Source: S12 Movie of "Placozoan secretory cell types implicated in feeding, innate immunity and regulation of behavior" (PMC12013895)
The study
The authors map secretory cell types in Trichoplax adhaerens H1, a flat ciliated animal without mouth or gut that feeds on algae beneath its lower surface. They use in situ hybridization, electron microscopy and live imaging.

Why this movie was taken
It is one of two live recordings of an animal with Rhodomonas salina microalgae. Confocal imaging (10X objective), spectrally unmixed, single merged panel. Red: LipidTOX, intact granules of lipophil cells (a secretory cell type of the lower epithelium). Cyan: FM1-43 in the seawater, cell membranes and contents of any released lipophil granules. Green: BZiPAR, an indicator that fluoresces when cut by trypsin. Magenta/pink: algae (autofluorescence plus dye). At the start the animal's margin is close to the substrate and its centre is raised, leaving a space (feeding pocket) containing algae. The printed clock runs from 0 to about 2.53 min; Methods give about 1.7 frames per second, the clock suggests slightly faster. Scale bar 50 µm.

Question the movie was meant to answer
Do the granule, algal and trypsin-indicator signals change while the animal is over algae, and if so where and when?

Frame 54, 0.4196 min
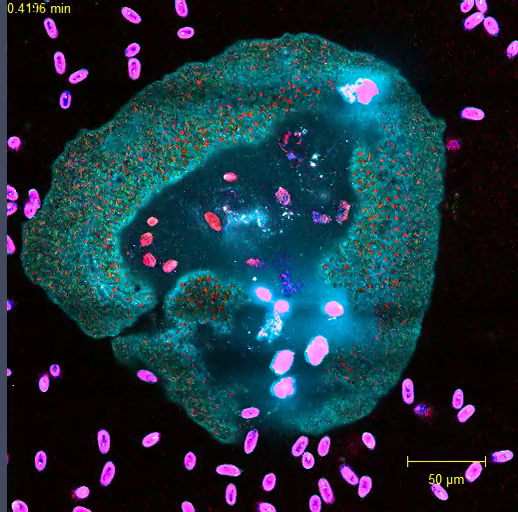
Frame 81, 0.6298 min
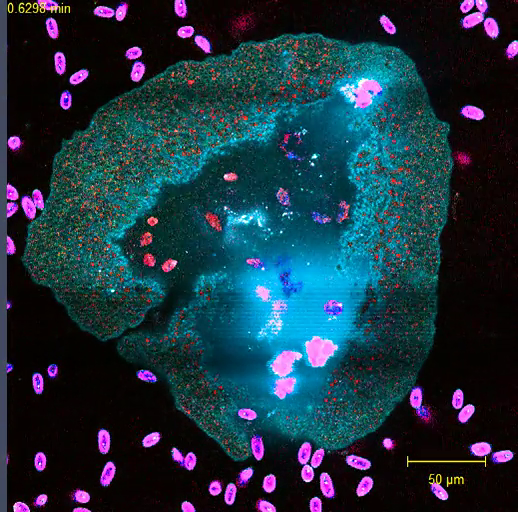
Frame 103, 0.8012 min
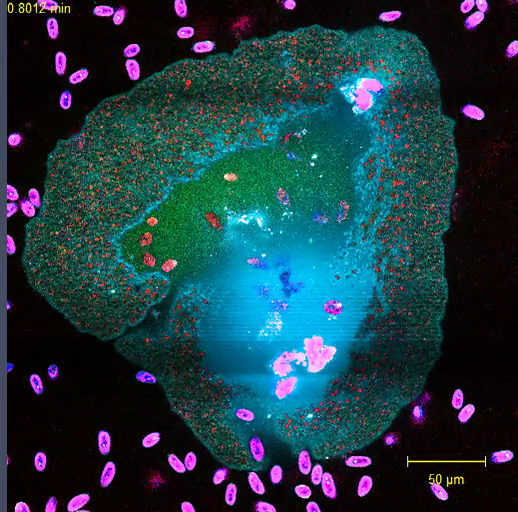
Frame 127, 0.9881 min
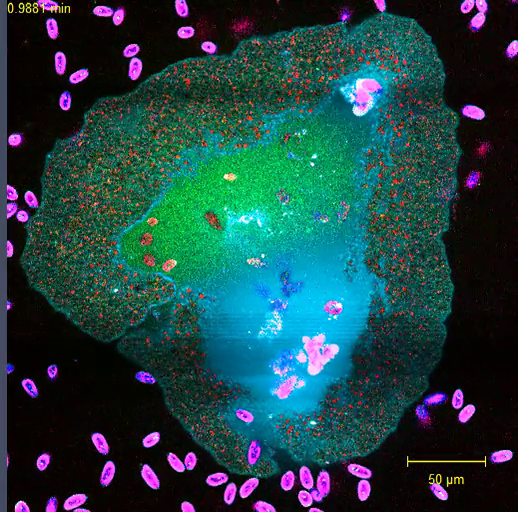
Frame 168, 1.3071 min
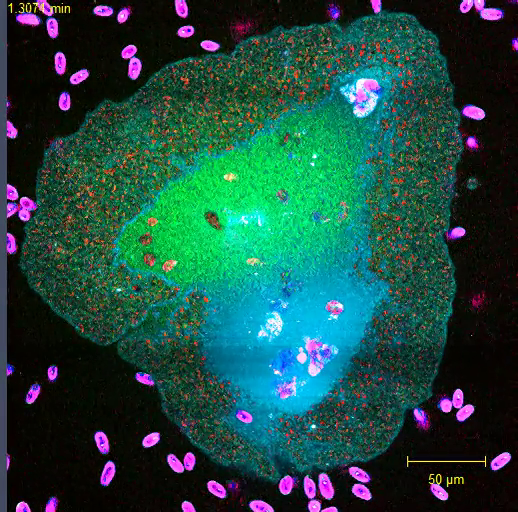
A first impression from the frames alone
Trypsin-like activity appears late, and away from the freshly lysing algae. The frames show inner-margin granule loss and algal paling by about frame 34 and algal leakage by about frames 47-54. A faint BZiPAR rise follows only at about frames 72-81 and is clear by frames 93-102. It begins in the narrow arm among older remnants, while the lower pocket with the leaking algae shows little. If active trypsin left the lipophil cells in the main discharge, signal should rise promptly beside the discharge. Inference: a second secretory step (such as gland cells responding to algal contents), zymogen activation, or recovery from transient acidity could set the delay. The location is less secure than the delay, because the leaked cloud may mask BZiPAR.

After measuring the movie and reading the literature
Trypsin signal comes late; its place is unresolved
In both filmed placozoans the trypsin signal appears 20 to 30 seconds after the algae-bursting granules are released, as the authors already report, while its late arrival around the burst algae is visible but is a mixture of imaging suppression and possibly a real difference that these movies cannot separate.

No raw spectra, dye spike-in, pH reporter or inhibitor test exists for these movies, so causes below are inferred. One test I could run went against my first reading of the location.

A placozoan digests algae outside its body. Lipophil cells discharge granules, algae burst, and a dye reports trypsin activity. The first reader noted that this activity comes late and starts away from the bursting algae.

The delay is seen in 2 of 2 filmed animals. In S12 the discharge is a sharp event at frames 31-33 and reaches the arm margin too. Cyan-corrected green stays flat for frames 41-60, departs at 71-74, and raw green rises by about frame 86: 19-25 seconds by the printed clock. In S11 the lag is about 32 seconds. The early part of the S12 onset is ambiguous because cyan falls first.

The late arrival around the burst algae is also seen in 2 of 2. At frame 102 green is 61-72 in the arm and 4 in the cloud core. Imaging suppression is certainly present: scan rows through the lower pocket lose about half the green of control tissue, and green emerges in the cloud as cyan fades. But cyan brightness alone cannot explain the pattern. At frame 140 and equal cyan, green is 72 in rows 230-260, 57 in rows 262-285 and 2 in rows 335-375; at frame 300, after the cloud has faded, it still runs from 140 to 66 down the pocket. Row dimming, pocket depth or quenching could produce some of this, and so could a real lag. An S11 burst that I first took as evidence of masking does not serve: most of the green loss came before it.

The paper reports and plots the delay and reads it as secretion by central ventral cells after lipophil discharge. Its figures show the arm-first order without comment. A later paper finds groove acidification lasting tens of seconds in a related haplotype, so acidity could contribute, as could zymogen activation.

Two cautions: the field is magnified about 1.3-fold over frames 35-40 with an unchanged scale bar, and S10 Fig times look about twice the clock, judged by eye.

Verdict: the observation is confirmed. The delay is in the source paper. Whether trypsin truly starts away from the lysing algae is unresolved; I give it about 25% as the dominant account.

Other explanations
DELAY: (1) Transient acidity, about 15%: H2 grooves fall to mean minimum pH 6.0 for tens of seconds (PMC12855814); against, other haplotype, zymosan food, no pH measure here. (2) Zymogen activation after early release, about 15%; untested. (3) Detection or unmixing floor making a short lag look long, about 10%; for, cyan falls before raw green rises; against, about 40 flat frames. (4) Zoom: excluded as the direct cause, since E stays flat for over 30 frames after it.
PLACE: (5) Masking by cyan brightness alone: contradicted by the matched-cyan test. (6) Detector streaks alone: contradicted, since cloud-top rows 240-270 are also late. (7) Absorption or quenching by leaked pigment, or a shallower lower pocket: compatible, untested. (8) Slow mixing: free small product should cross about 60 um in seconds, which argues against a lasting boundary, but the gradient at frame 300 shows the signal does not level out, so this argument is weak.

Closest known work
Nearest: PMC12013895 (source, opened): same movie, same delay, same second-cell-type reading. Left as new: only the spatial order as a discussed result, and the imaging cautions.
PMC12855814 (opened, passages): groove acidification to mean minimum pH 6.0 in Trichoplax H2; no relation to trypsin onset.
PMC4558020 (opened, passages): discharge, prompt lysis, churning, leaked material diffusing for about 1 minute; no trypsin reporter in the passages read.
PMC6737977 (opened, passages): earlier placed trypsin transcripts in lipophil cells, which would predict prompt release.
PMC11452194 (preprint, seen in search, not opened).

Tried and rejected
Masking as the main cause of place (my first reading, put at 75%): lowered after the matched-cyan test. The S11 single-alga burst as proof of masking: withdrawn. In the 24-42 px ring E had already fallen from 10.8 to 3.7 by frame 58, before most of the cyan rise, and a nearby discharged patch without a burst fell from 12.0 to 2.5 as its cyan rose from 35 to 89; far tissue rose from 12.7 to 15.6. Display clipping: rejected, cloud G is about 190. Streaks as sole cause: rejected. Zoom as cause of the rise: rejected. Motion burst at green onset: not seen; measure not validated on a known burst. Profile points on debris (E about -30) were not used. S11 cyan G/B spans 0.79-1.08, so its E values, including -11 in the cloud core, are rough.

